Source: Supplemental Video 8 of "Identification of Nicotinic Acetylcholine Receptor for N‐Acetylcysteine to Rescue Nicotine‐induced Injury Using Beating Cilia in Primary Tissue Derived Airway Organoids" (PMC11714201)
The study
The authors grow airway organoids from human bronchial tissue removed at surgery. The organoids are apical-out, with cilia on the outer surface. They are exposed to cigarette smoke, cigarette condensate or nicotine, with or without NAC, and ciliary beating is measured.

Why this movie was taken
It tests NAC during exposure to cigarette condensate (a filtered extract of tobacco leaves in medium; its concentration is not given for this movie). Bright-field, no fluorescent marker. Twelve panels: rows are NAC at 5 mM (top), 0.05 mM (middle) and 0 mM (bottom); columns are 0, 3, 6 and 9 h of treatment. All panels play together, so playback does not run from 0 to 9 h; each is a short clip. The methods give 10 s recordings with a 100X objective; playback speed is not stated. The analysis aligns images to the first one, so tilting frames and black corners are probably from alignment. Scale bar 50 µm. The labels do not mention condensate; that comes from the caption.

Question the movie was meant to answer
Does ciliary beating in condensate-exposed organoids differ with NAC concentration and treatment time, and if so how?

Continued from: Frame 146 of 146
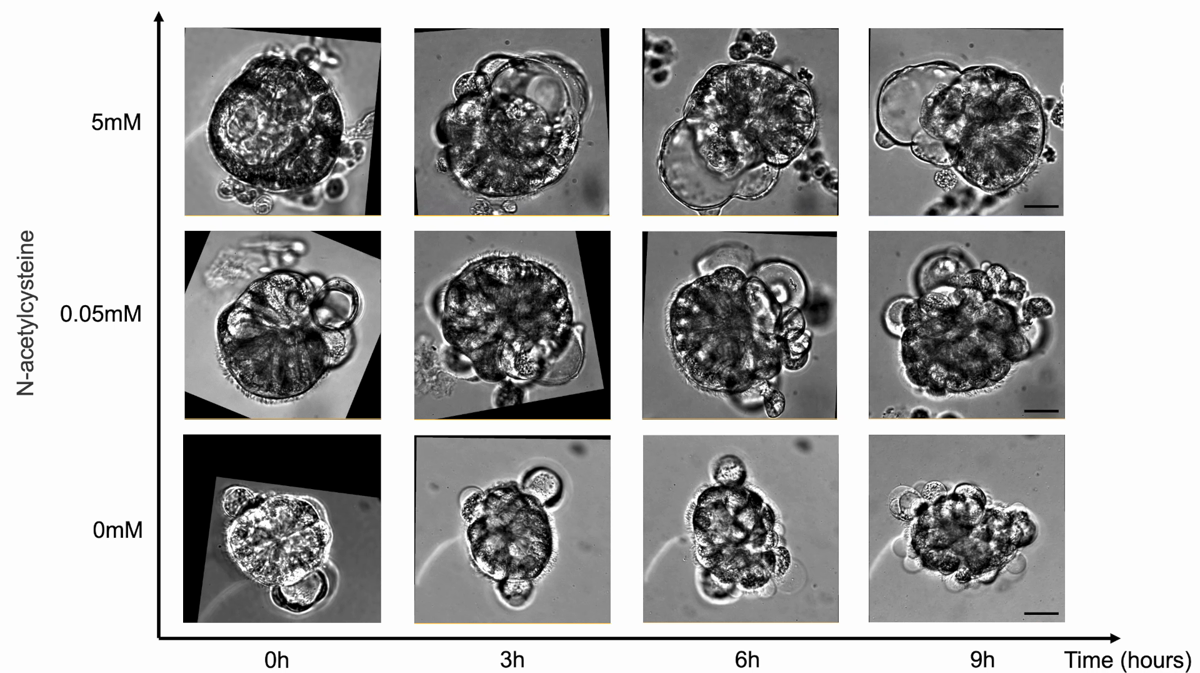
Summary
The multiciliated cells of these apical-out bronchial organoids face the medium, and the movie shows directly where their cilia beat. In 5 mM NAC, the rim and the cells resting on it move at 0, 3, 6 and 9 h. In 0.05 mM NAC, cilia beat along much of the free surface at 0 and 3 h, weakly over part of it at 6 h, and not at 9 h. Without NAC, they beat strongly at 0 h, in a few small patches at 3 h, and not at 6 or 9 h, although upright cilia are still visible at 6 h. Specks jiggling in the medium show that the clips without NAC at 6 and 9 h are live. Each pattern is constant through its clip; frame numbers are not treatment times.

Ciliary thrust probably also moves whole organoids. From frames 1 to 146, the 0.05 mM organoid at 0 h turned by close to 20° and its 3 h counterpart by about 9° in the opposite sense. The 0 h organoid without NAC turned about 7° and drifted steadily by about half its diameter, and the 5 mM organoid at 0 h turned about 6°. The 5 mM organoid at 9 h rocked slightly. Turning reports imbalance of thrust and can be absent while cilia beat. Swellings and blebs kept their form within clips.

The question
Ciliary beating does differ with NAC concentration and treatment time. In condensate it is lost with time, earliest without NAC (patchy by 3 h, gone by 6 h), later at 0.05 mM (reduced at 6 h, gone by 9 h), and not by 9 h at 5 mM. NAC therefore appears to delay or prevent ciliary arrest in a dose-related way. Companion recordings support the reading: without condensate, cilia still beat at 9 h with or without NAC, and in 20% condensate without NAC they are still at 6 and 9 h. Limits remain. The movie gives presence and extent of beating, not frequency, because it holds only about seventy distinct images. Each condition is one organoid, those without NAC are smaller from the start, and cells shaken at the 5 mM rim make the beating area hard to measure there. The frames do not show whether NAC works as an antioxidant, by raising glutathione, by binding condensate chemicals or by another route.

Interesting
1. Cilia stop before they disappear: upright, motionless fringes remain at 6 h without NAC and at 9 h in 0.05 mM. Failure of ATP supply, dynein activity or upstream signalling is more likely than shedding. Confidence that they are still is high; the cause is a guess. Washout, ATP measurement and reactivation of permeabilised cilia would separate these. The blebs around the 9 h organoid without NAC suggest that injury follows, which annexin V and a dead-cell dye could time.

2. Arrest is patchy. Without NAC at 3 h, and in 0.05 mM at 6 h, beating stretches border still ones. Cells may differ in glutathione reserve, nicotine response or exposure. Confidence in the patchiness is moderate, since only the in-focus rim is seen. Mapping beating against a redox sensor cell by cell would test this.

3. At 5 mM NAC, large thin-walled swellings appear at 3, 6 and 9 h but not at 0 h, yet the cilia beat. Similar swellings occur in 20% condensate without NAC at 3 h in a companion recording, so they are not specific to NAC. Condensate may alter ion and water transport or junctions. Confidence is low; time-lapse with osmolarity controls and CFTR or ENaC inhibitors would help.

4. Granular material beside both turning 0.05 mM organoids stays with the epithelium but quivers, and a loose cell beside the 5 mM, 9 h organoid turns in place. Attachment by mucus and stirring by nearby cilia would explain both. Mucin staining and tracer beads would separate tethering from flow.

